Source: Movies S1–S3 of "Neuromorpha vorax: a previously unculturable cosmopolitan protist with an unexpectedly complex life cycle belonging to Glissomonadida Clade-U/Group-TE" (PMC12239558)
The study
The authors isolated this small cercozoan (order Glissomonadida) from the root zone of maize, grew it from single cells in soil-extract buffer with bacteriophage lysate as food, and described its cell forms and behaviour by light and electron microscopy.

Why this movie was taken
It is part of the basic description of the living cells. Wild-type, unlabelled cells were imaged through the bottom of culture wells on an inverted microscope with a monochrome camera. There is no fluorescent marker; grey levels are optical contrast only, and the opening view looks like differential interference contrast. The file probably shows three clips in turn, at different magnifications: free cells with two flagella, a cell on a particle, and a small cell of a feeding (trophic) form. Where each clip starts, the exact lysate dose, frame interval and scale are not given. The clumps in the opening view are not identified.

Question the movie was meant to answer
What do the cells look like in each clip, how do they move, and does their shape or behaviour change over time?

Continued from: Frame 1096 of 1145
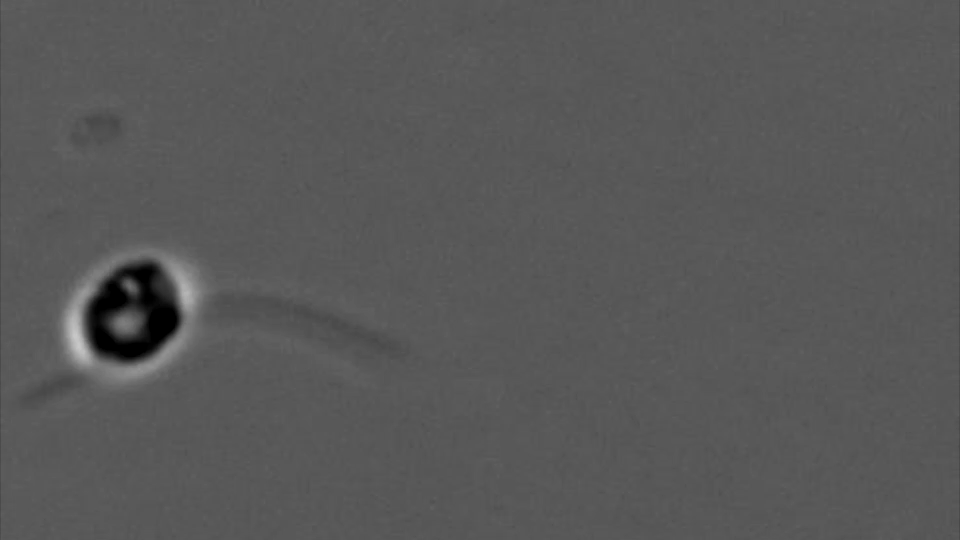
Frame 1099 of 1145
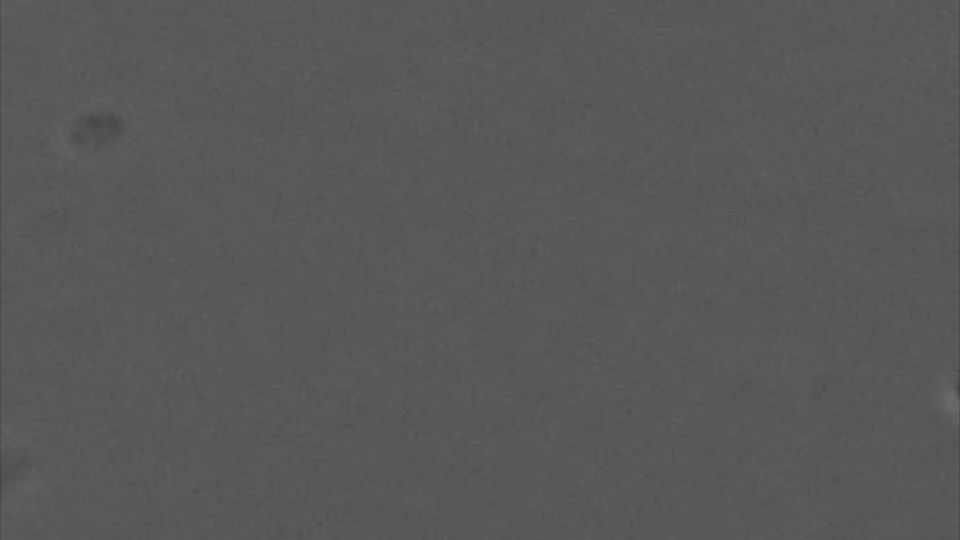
The trophic cell has probably glided out of the field under its restored flagella, so its return to motility now looks sustained rather than a single jump. Its body is gone, and a faint smudge remains at the field edge, close to where its short anterior flagellum had been pointing. This could be the tail end of the long trailing flagellum, still crossing after the body has left. In that case the flagellar tip that had stayed near one place has been released and is following the body.

If so, the cell moved about four body diameters, again within a few frames. At 100 times real time, that interval may span seconds, a plausible time for flagellar gliding. The fixed speck holds its position, which argues against a field shift, although a stuck speck would not reveal local flow.

A haloed edge at the opposite border is probably the loose fleck that had been wandering on that side, rather than a new cell. The departing body was last seen slightly oval, so the spindle outline glimpsed earlier has not been shown to persist during travel.

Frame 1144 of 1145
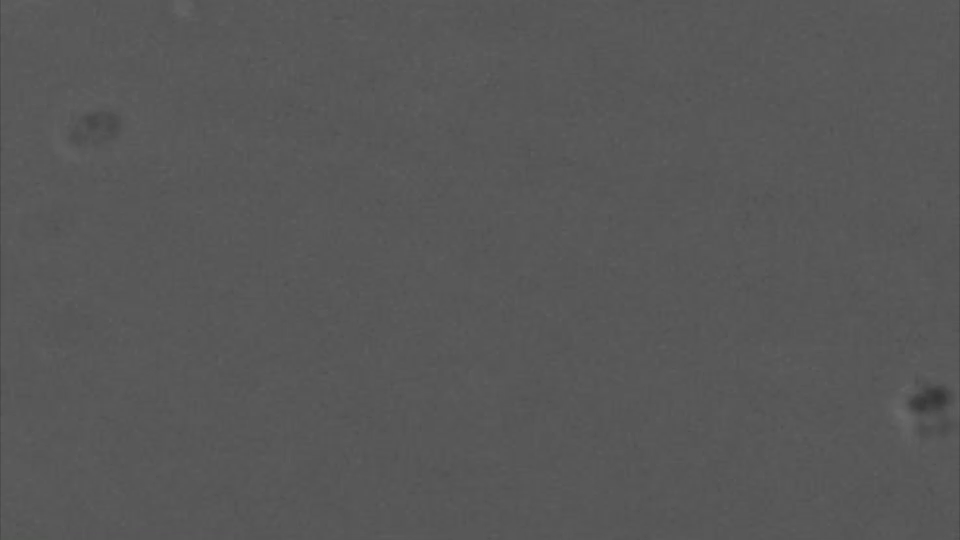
The trophic cell has left and does not return. The faint smudge at its exit point also disappears, as expected if it was the trailing flagellum following the body out. The clip therefore ends with motility restored, but without showing whether the cell holds the gliders' spindle shape once it is travelling.

The fleck at the opposite border does not behave like a glider. It comes in by about one and a half trophic-cell diameters, shifts back and forth, and ends near the border again, looking round, slender or two-lobed in turn. No flagellum or steady heading is visible. A smaller fleck wanders too, not always in the same direction, so shared flow alone cannot explain both. Both are probably loose debris or bacteria tumbling by thermal motion, which 100-fold speed-up exaggerates; a small, actively moving cell remains possible. The resident speck stays put, probably stuck to the floor.

The trophic cell's departure contrasts with this wandering: it kept one heading, short flagellum first, and did not come back. That favours flagellar propulsion, although a push from local flow at the start cannot be excluded.

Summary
*Neuromorpha vorax* appears to alternate between fast flagellar travel and slower, shape-changing contact with surfaces. Only frame numbers give timing, and the three clips show different cells.

In real time (frames 1–244), compact flagellates glide along the well floor, short flagellum leading and long one trailing. They steer independently, without visible pseudopodia. In a sharp turn (about 81–129) the trailing flagellum stays on its old track while the body pivots.

At 100× real time (about frames 247–397), a flagellated crawler pulls itself up to the fixed tip of a branched arm, relocates abruptly, spreads two arms onto a particle, shifts it about 2 µm during the encounter and leaves without engulfing it.

At 100× (about frames 397–1144), a round trophic cell remodels branched, probably actin-based pseudopodia. It withdraws them by frame 685 and stays compact through 829. A knob unfolds into a long flagellum by about 1017. The body then swings about that flagellum's nearly fixed end, showing a spindle outline briefly at 1085. By 1097 it moves off with a short flagellum ahead and a long one behind, and by 1099 it has left the field. Actin, adhesion and flagellar motors are inferred, since nothing is labelled.

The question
The movie answers it largely. Appearance and gliding are clear: frames 1–244 show streamlined biflagellate cells travelling smoothly and turning. Change of shape and behaviour over time is also clear: the crawler deforms, works at its particle and detaches (247–397), and the trophic cell loses its arms, rounds up, unfolds flagella and departs (397–1099).

Three things remain open. The trophic cell shows the glider's spindle shape only for a moment and looks nearly round when it leaves, so a lasting conversion is not shown. Crawling may combine cortical deformation with flagellar force, and flow may have helped to move the trophic cell. Feeding cannot be judged, because no engulfment is visible and phage uptake could not be resolved.

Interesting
1. The long flagellum seems to grip the floor in two settings: it keeps to its track when a glider turns (81–129), and its far end stays near one place while the converting cell swings about two body diameters (1067–1097). I am fairly sure of the geometry, less sure of adhesion. Imaging the floor contact by interference reflection, or following beads on the flagellum, would test it. Tubulin staining through conversion would show whether the flagellum was kept folded or newly built.

2. The crawler probably tugs a particle and then abandons it (299–397), perhaps sampling and rejecting it. Contact is fairly certain; about 1 µm of the particle's roughly 3 µm displacement came before it, so the pull is modest, and rejection is a guess. Offering inert beads, bacteria and phage-coated beads, and scoring contact time and uptake, would test selectivity. Labelled phage would reveal hidden feeding.

3. Pseudopodia appear to bear tension. The crawler's body travels to its arm's fixed tip (257–271), and the trophic body drifts toward its branched arms, then back as they withdraw (397–685). Confidence is moderate, because flow or shape change could contribute. Laser-cutting an arm, inhibiting actin, or measuring traction on a soft substrate would test it.

